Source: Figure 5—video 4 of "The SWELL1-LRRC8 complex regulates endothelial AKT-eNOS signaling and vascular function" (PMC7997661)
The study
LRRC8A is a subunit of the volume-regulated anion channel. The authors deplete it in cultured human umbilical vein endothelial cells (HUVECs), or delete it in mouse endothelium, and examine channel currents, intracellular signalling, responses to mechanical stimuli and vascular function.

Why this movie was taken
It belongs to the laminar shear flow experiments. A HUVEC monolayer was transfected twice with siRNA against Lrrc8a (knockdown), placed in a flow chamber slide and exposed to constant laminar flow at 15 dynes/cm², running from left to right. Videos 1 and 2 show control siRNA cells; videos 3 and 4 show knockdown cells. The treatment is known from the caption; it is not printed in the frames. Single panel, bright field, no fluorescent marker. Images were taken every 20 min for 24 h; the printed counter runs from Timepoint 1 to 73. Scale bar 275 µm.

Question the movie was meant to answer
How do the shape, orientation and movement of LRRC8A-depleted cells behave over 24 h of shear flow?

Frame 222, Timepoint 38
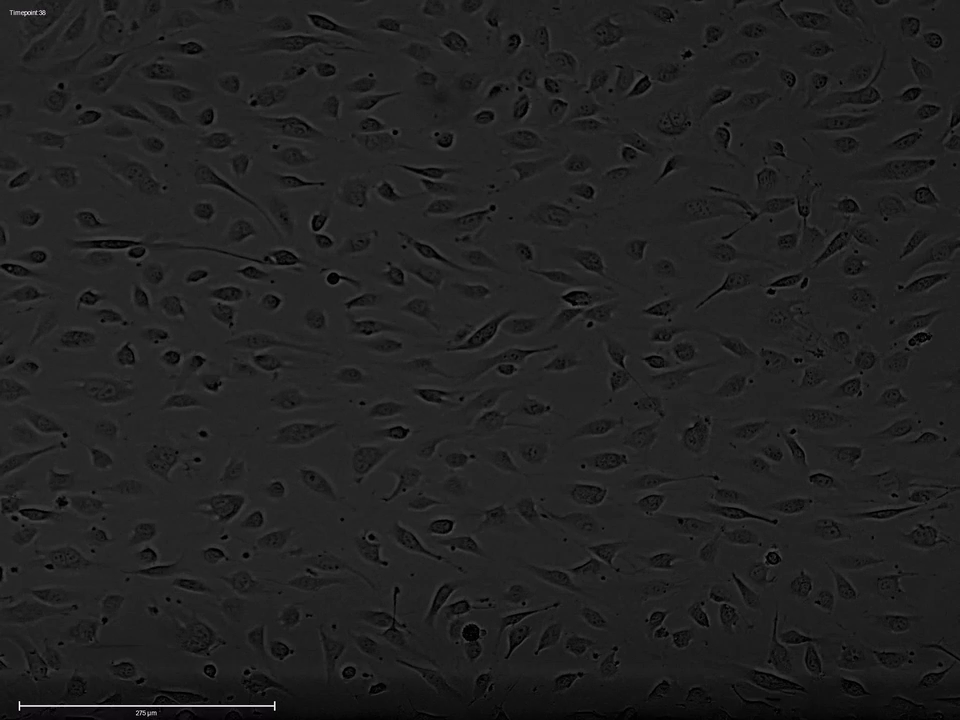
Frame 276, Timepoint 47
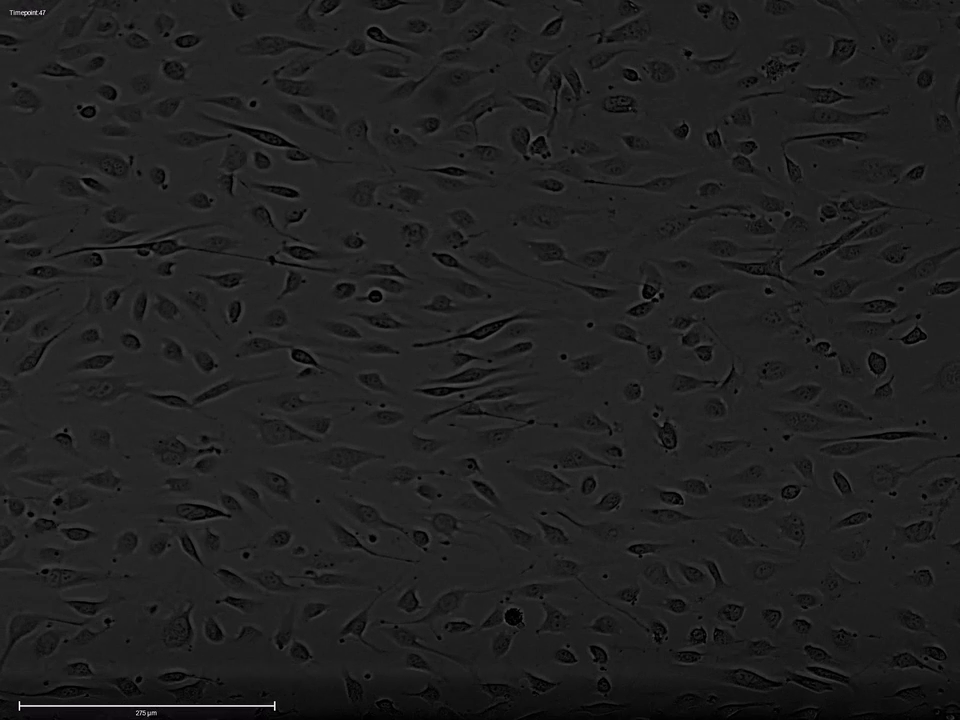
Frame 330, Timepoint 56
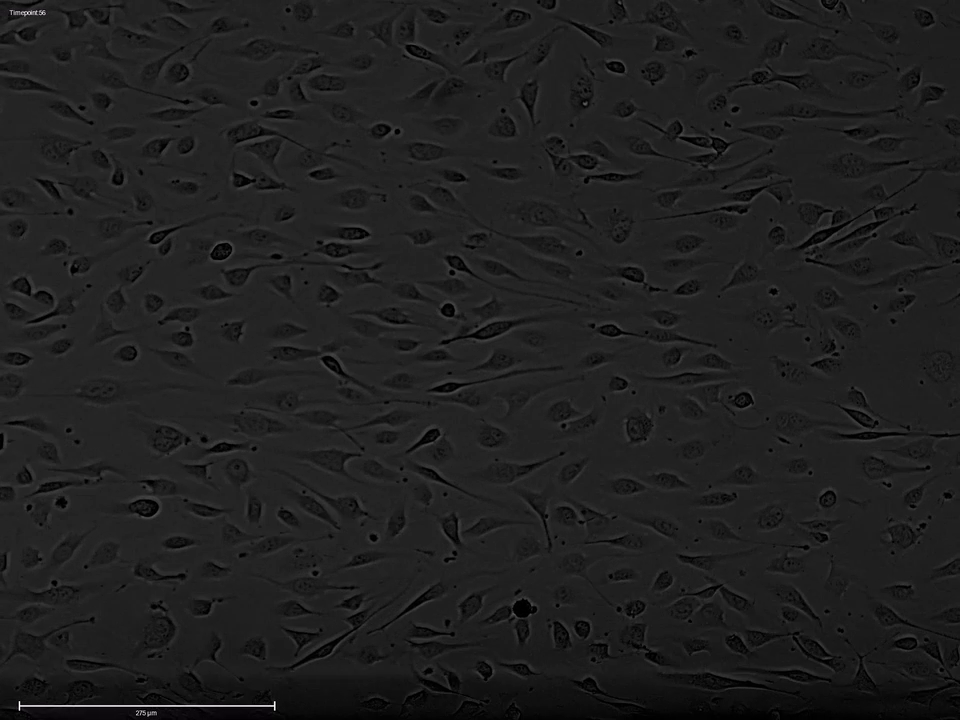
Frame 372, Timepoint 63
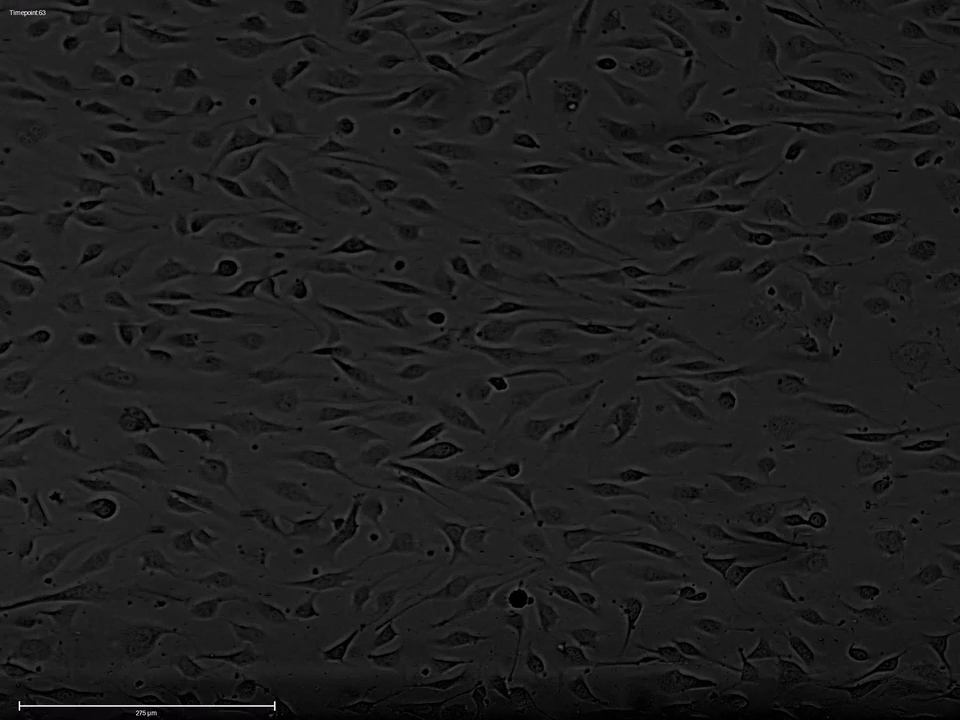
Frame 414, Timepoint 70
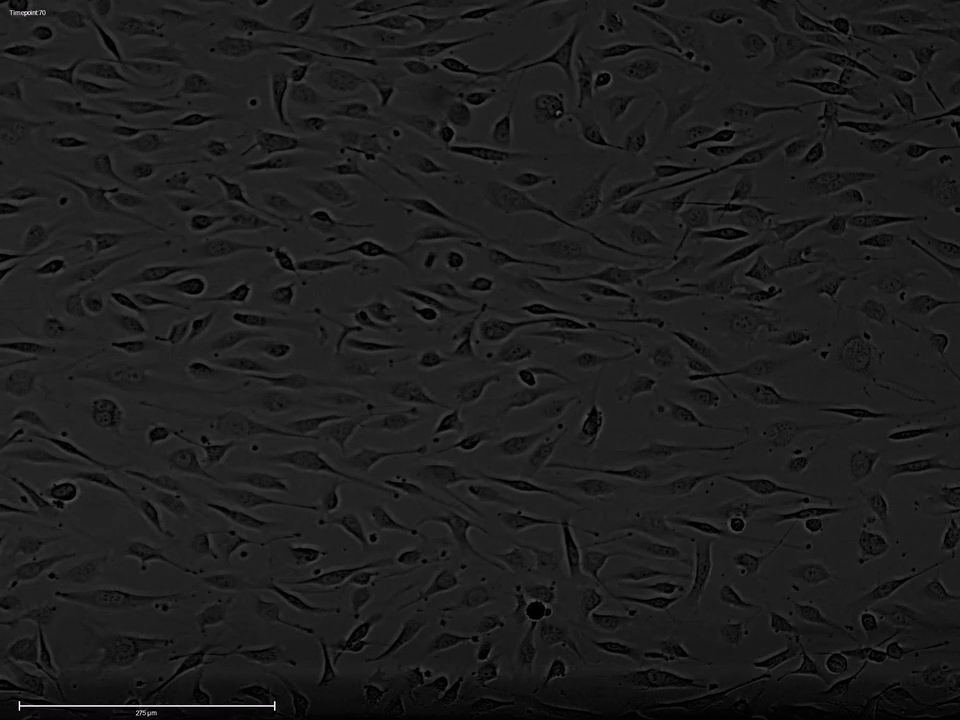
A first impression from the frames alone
Elongation and alignment come apart after about 12 h: cells keep lengthening but stop turning toward the flow. Seen and measured in the notes: spindles keep getting longer to 24 h, while mean alignment stays near 0.57-0.58 from Timepoint 38. Control movies measured the same way reach 0.75 with similar elongation. Individual cells show the same split, stretching while oblique or crosswise. Established: elongation and orientation to flow usually develop together in HUVECs. Inference: LRRC8A may matter more for reading or holding flow direction than for building a long, polarised cell. Lower density in knockdown layers is a serious alternative, and there are only two movies per condition.

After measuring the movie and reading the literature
Knockdown cells still turn, but align less
In 4 of 4 movies, two control and two knockdown, endothelial cells keep lengthening after their alignment with flow slows, so the split is not special to loss of LRRC8A; both knockdown layers end less aligned, yet many of their misaligned cells still turn toward the flow, and why they end lower is untested.

What would settle the cause could not be run: matched density, rescue, and proof of knockdown in these fields. The movies can only test whether the split is there, whether it is special to knockdown, and whether cells stop turning.

When flow starts, endothelial cells lengthen and turn parallel to it. The first reader proposed that cells lacking LRRC8A go on lengthening after 12 h but stop turning. In the main movie median aspect ratio climbs from 2.2 at timepoint 37 to 3.5 at 73, while alignment (1 perfect, 0 random) goes from 0.59 to 0.69 at timepoint 55 and 0.66 at the end. Alignment is flat only in the last third.

The split is not special to knockdown. Alignment slows while cells lengthen in 4 of 4 movies. Control video 2 is nearly flat from timepoint 37 while its cells go from 2.5 to 3.9; control video 1 slows but still rises. Against this, only the main movie is truly flat in the last third.

The conditions differ in level: 0.60 and 0.66 in knockdown, 0.79 and 0.78 in controls, with the same order at three thresholds, without segmentation and after allowing for aspect ratio. The source reports this in Fig 5C-F, together with less elongation in 5G, which argues against normal lengthening with lost direction.

Do they stop turning? No. Cells more than 30° off course reached within 20° in about 140 min in 62 of 165 and 55 of 173 control windows, and in 73 of 208 and 31 of 100 knockdown windows (counts from rounded rates). Net turning was somewhat smaller in knockdown, so a moderate loss is not excluded. Aligned cells drifted off more often in knockdown video 3 (0.104 against 0.023 and 0.028). The main movie's 0.043 overlaps controls, and a stricter test agrees. Failure to hold direction thus rests on one movie of two.

Density is the strongest rival. Knockdown fields hold about 30% fewer cells before flow acts, and these are already longer. Local crowding within a movie does not predict alignment, but whole layers were never matched, and very sparse cells align poorly. The lowest strip of the main movie ends least aligned, perhaps beside a wall; yet it was the best aligned strip at timepoints 19-25, so this is uncertain.

I conclude that the late split occurs in controls too, the lower alignment is the paper's own result, and the claim that turning stops is contradicted. The mechanism remains open.

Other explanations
1. LRRC8A needed to read flow direction (first reader). For: lower S, also AR-standardised, in 2 of 2 KD movies; slightly smaller net turning from >30° and from 15-30°. Against: fraction of oblique cells turning in overlaps controls; early S slopes 0.192, 0.173 against 0.188, 0.218. As 'stops turning', under 5%; as a partial reduction, about 20%.
2. Density or layer state. For: 374 and 385 objects at TP1 against 534 and 561, and initial AR 1.80, 1.77 against 1.59, 1.60, so layers differ before flow; sparse cells align poorly (PMC11423816). Against: within movies S is unrelated to neighbour number (r -0.08 to 0.03), and the gap remains at equal neighbour counts. Whole-layer density never matched. About 40%.
3. Side wall with low shear in main. For: dark band at the bottom; S 0.497 at y>550 against 0.65-0.73 elsewhere at TP67-73; calculated floor shear about 62% at 0.1 mm from a wall. Against: the same strip was the best aligned (0.523) at TP19-25, wall not identified in any text, and trimming was done after seeing the data, in main only. About 45%, and it cannot explain video 3.
4. Noise from low contrast in KD. For: one-frame jitter 2.1-2.3° against 1.7-1.8°; in main the ratio to controls does not grow with lag (9.8° against 8.4-8.6° at 4 h). Against: it grows in video 3 (13.4°); level gap holds at three thresholds and without segmentation. Level, about 5%; leaving rate in main, could account for it.
5. Transfection toxicity or mosaic knockdown: not testable.

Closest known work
Nearest: PMC7997661 (source, opened): same lower and slower alignment. Left as new: only the alignment time course with aspect ratio, and the turning-in and leaving rates, of which the leaving rate differs in 1 of 2 KD movies.
PMC3689914 (opened, passages): HUVEC at 15 dyn/cm2 elongated by 12 h, alignment maximal only at 36 h; shape and angle have different kinetics in normal cells, but in the opposite order to here.
PMC12518141 (opened, passages): aortic layers; alignment rises, dips at about 10-29 h, then completes; low-density layers align monotonically. Same: ordering can stall in normal cells; differs: cell type, no knockdown, and its density effect does not predict worse alignment in sparser layers.
PMC11423816 (opened): sparse (10%) cells align much less than confluent; far sparser than here.
PMC9165505 (opened, passages): elongation and alignment plateau at about 6-8 h; order falls with senescent fraction.
PMC12052130 (opened, passages): Tie-2 siRNA lowers both alignment and elongation in HUVEC.
PMC8634629 (opened, passages): CFTR inhibitors prevent alignment in lung microvascular cells.
PMC4265761 (opened, passages): β1 integrin silencing blocks, CCM2 loss changes, shape and orientation responses.
PMC3164210 (opened, passages): JNK2 and alignment; no split seen in the passages read.
Seven searches found no turning-rate study in LRRC8A-depleted endothelium.

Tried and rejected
A check returned nothing and was rerun as a check. Spliced frames: none seen by frame differencing. Tilted director: within 4.4° of horizontal, |S| equals S. Threshold choice: order of movies unchanged. Local density within a movie: no relation to S. First turning analysis chose and measured on the same frames, so suffers regression to the mean; repeated with separate frames and double windows. 'Stops turning': rejected. 'Turns equally': not established, since net turning estimates are somewhat lower in KD. Median centroid step was larger in KD (3.6, 3.4 px against 2.6, 2.8 px), opposite in sign to the paper's slower KD velocity (5I); it contains jitter and is not net distance. Limits: dark bodies are not whole outlines; dense halos may sharpen control spindles; tracks not checked by hand; two fields per condition.

